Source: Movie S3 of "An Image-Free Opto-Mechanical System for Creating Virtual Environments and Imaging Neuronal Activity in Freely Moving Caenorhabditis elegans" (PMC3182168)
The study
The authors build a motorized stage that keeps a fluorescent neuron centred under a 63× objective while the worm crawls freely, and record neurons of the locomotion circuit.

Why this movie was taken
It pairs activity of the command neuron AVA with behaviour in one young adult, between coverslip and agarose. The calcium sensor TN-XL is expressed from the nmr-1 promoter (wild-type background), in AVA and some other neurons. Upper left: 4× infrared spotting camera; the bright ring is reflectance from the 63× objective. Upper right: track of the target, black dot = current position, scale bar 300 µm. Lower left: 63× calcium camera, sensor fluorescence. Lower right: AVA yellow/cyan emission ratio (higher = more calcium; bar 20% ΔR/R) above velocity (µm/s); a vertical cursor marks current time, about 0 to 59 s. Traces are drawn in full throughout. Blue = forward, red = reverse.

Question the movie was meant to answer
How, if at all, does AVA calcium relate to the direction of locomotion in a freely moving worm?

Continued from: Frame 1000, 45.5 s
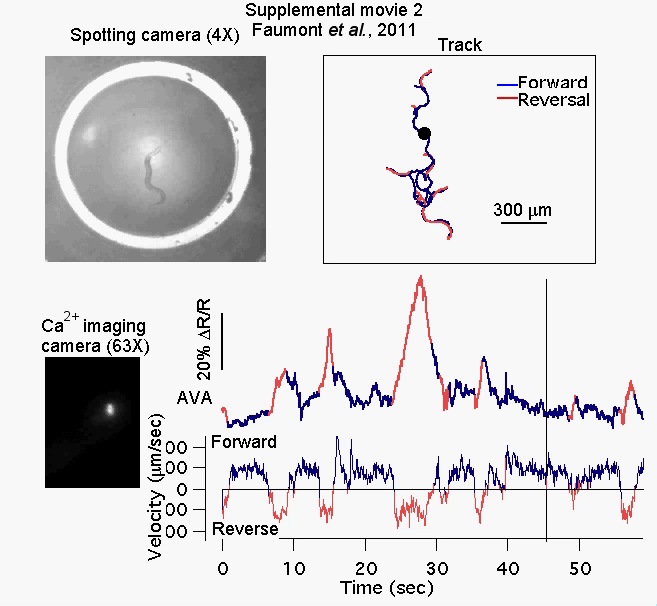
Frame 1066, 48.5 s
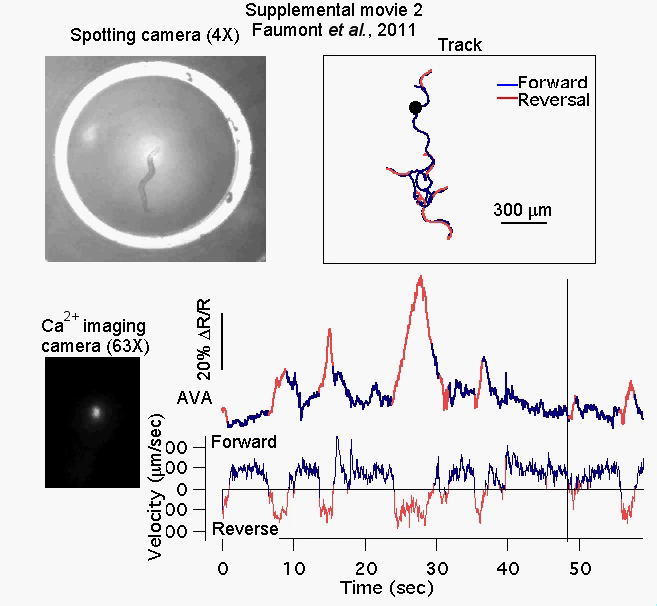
The forward circuit carries the worm through about one more head swing, then forward drive fades as it nears another switch. The neuron advances roughly 200 µm along a gently curved path, slower than just after the coil, and velocity falls toward zero by 48.5 s. The last of the tail hook straightens and the trunk holds only shallow bends, as expected if B-type motor neurons are passing ordinary waves tailward.

AVA calcium stays near its low level, varying by only a few percent and dipping slightly at the end, with no gradual rise as the worm slows. The slowing could reflect waning AVB/B-type drive, or inputs to backward motion not yet visible in AVA somatic calcium, which lags voltage. As at 24 s, a calcium build-up is not a required prelude to losing forward speed. The soma swings across the field and back, blurring midway, without a large ratio signal, so ordinary head swings contribute little here.

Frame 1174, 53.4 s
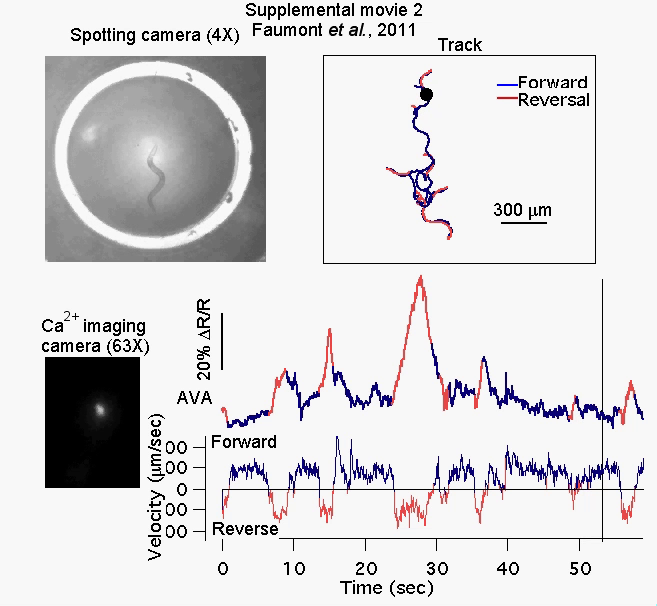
The direction switch flips to reverse only briefly, and AVA answers with a small response. Velocity turns negative just after 48.5 s and dips to about 100 µm/s backward near 49 s, while the AVA ratio climbs about 8% to a peak near 49.5 s, after the fastest backward movement. The neuron retreats only about 40 µm, but the tail bend that had just straightened reappears, so the whole body backs up rather than the head alone. Unlike the slight reversal near 31 s, this one carries a distinct calcium rise, probably from brief AVA drive to A-type motor neurons. Yet the bump at 21.4 s was similar in size without reversing the worm, so opposing forward drive may also decide the outcome.

Velocity then flickers around zero until about 51 s before forward movement recovers toward 100 µm/s, as if neither circuit immediately dominated. The ratio falls back by 50.5 s, recovers by two or three percent from about 51 to 52 s as forward movement resumes, then returns to about its starting level while the soma rotates and crosses the field.

The worm resumes with a modest head swing and a deeper S, not an omega-like turn. In other studies, short reversals likewise most often lead to shallow head bends and modest changes of course [PMC3614513].

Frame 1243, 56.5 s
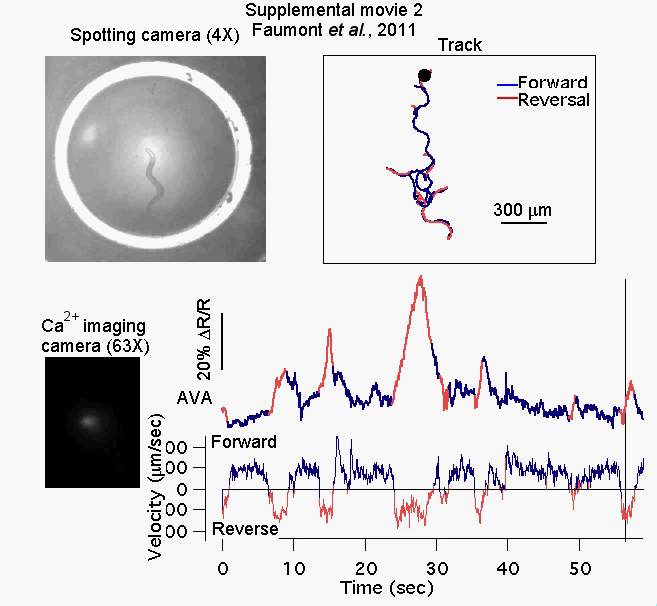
The direction switch has just flipped again, and the worm is backing up before any clear AVA calcium response appears. Forward circuits first carry the neuron about 170 µm around a head bend, until velocity crosses zero near 56 s. The neuron then retraces roughly 50 µm at up to about 140 µm/s backward while the trunk keeps its S-shaped posture, as expected if A-type motor neurons have taken over wave propagation.

The AVA ratio steps up by about 4% near 55 s, within the range of earlier forward bumps, then dips briefly as the reversal begins, as it did near 35.5 s, and is only now turning upward, barely above its pre-reversal level. The soma dims and blurs at this time, so the dip is probably partly a motion effect and may hide the true onset. A reversal starting before the somatic rise could mean that other backward neurons lead, but AVA voltage may already have risen, with calcium and TN-XL lagging behind. The main rise on the pre-drawn trace still lies ahead.

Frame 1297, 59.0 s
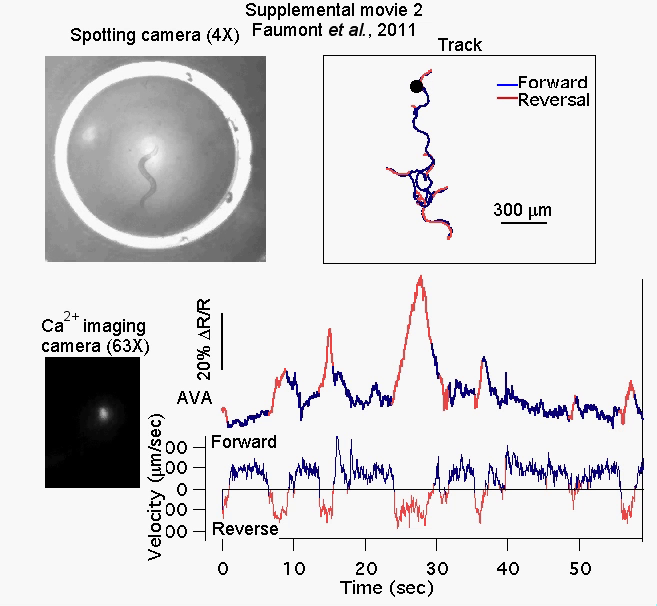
The direction switch completes its last cycle: AVA mounts a clear calcium response, then falls quiet as forward crawling returns. The ratio climbs about 15% from its dip at reversal onset to a peak near 57.3 s. The neuron backs up about another 100 µm before velocity crosses zero near 57.9 s. Because the peak precedes that crossing, AVA drive to A-type motor neurons was probably already waning. Calcium then falls to about its pre-reversal level within two seconds.

The neuron advances roughly 60 µm on a course angled away from its retraced path. The head swings to a new side while the trunk keeps its S, a modest reorientation with no omega-like turn visible before the recording ends. The soma brightens as the ratio falls, so brightness again does not follow calcium.

Across the movie, AVA calcium rises with every reversal that clearly moves the worm backward and stays low through most forward crawling and steering, and its largest response accompanies the longest reversal. The forward bumps, and the slight reversal near 31 s if it was more than contact between head and tail, show that this coupling is imperfect, and it remains correlational.

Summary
Competing circuits set the worm's crawling direction. From earlier work, AVA drives A-type motor neurons for backward waves, while AVB and PVC favour B-type motor neurons and forward waves. Only AVA calcium, reported by TN-XL, and behaviour are seen here.

The recording opens as a reversal ends. AVA calcium then stays low through a forward run and a deep turn (1–6.5 s). It rises about 15% in the reversal at 6.5–9.2 s, about 22% at 13.6–15.5 s, and about 45% in the longest, at 24–29.5 s. A slight reversal near 31 s, with the head pressed against the tail, brings no clean rise. Smaller responses follow at 35–36.7 s (about 17%), 49 s (about 8%) and 56–57.9 s (about 15%). Between reversals calcium falls back, more slowly than direction changes, while the worm crawls or steers. Omega-like turns follow the reversals ending near 15.5 and 36.7 s, and the head leads the body out of each coil. From about 42 s the worm mostly crawls ordinarily, with only shallow reorientations.

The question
AVA calcium rises during backward movement and falls around the return to forward. The movie answers this clearly as a correlation in one worm, but only partly as a mechanism. The traces show it at 6.5–9, 14–15, 24–28, 35–37, 49 and 56–57 s. The 27.6 s frame catches the worm backing near the highest ratio, and the 42.7 s frame shows forward crawling with a low ratio. The soma often dims during reversals, so motion may alter some peaks. But in the companion AVB recording the ratio falls in reversals and rises in forward runs, so backward movement does not simply raise the ratio. Calcium does not simply encode speed. The coupling is imperfect: bumps of 6–7% occur during forward movement at 21.4 and 33 s. Lag between voltage and somatic calcium hides which comes first, and cause is untested.

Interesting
1. AVA calcium peaks before several reversals end, near 8.8, 15.0, 27.8 and 57.3 s, whereas other recordings describe a peak around the end of backward movement [PMC8439659]. Backward movement may outlast peak AVA drive, sustained by AVE, AVD or A-type motor neurons, which can drive backward crawling without premotor interneurons [PMC5780044]. The timing is fairly sure, the cause uncertain. Test: image AVA with a faster sensor alongside A-type motor neurons, and silence AVA optogenetically mid-reversal.

2. AVA bumps of 6–7% at 21.4 and 33 s do not reverse the worm, although a rise of about 8% accompanies the brief reversal at 49 s. Opposing AVB drive may set a variable threshold. Confidence is low, because motion could explain the bumps. Test: image AVA, AVB and AVE together with a calcium-insensitive control.

3. Forward movement stalls or slips back while the head lies against the worm's own body, near 10, 17.5, 31 and 39 s, then resumes as the head swings past, without a clear new AVA rise. Self-contact may block the head mechanically, or touch neurons may pause the circuit. Confidence is moderate for the contact, low for the cause. Test: higher-resolution body imaging in wild-type and touch-defective *mec-4* worms.

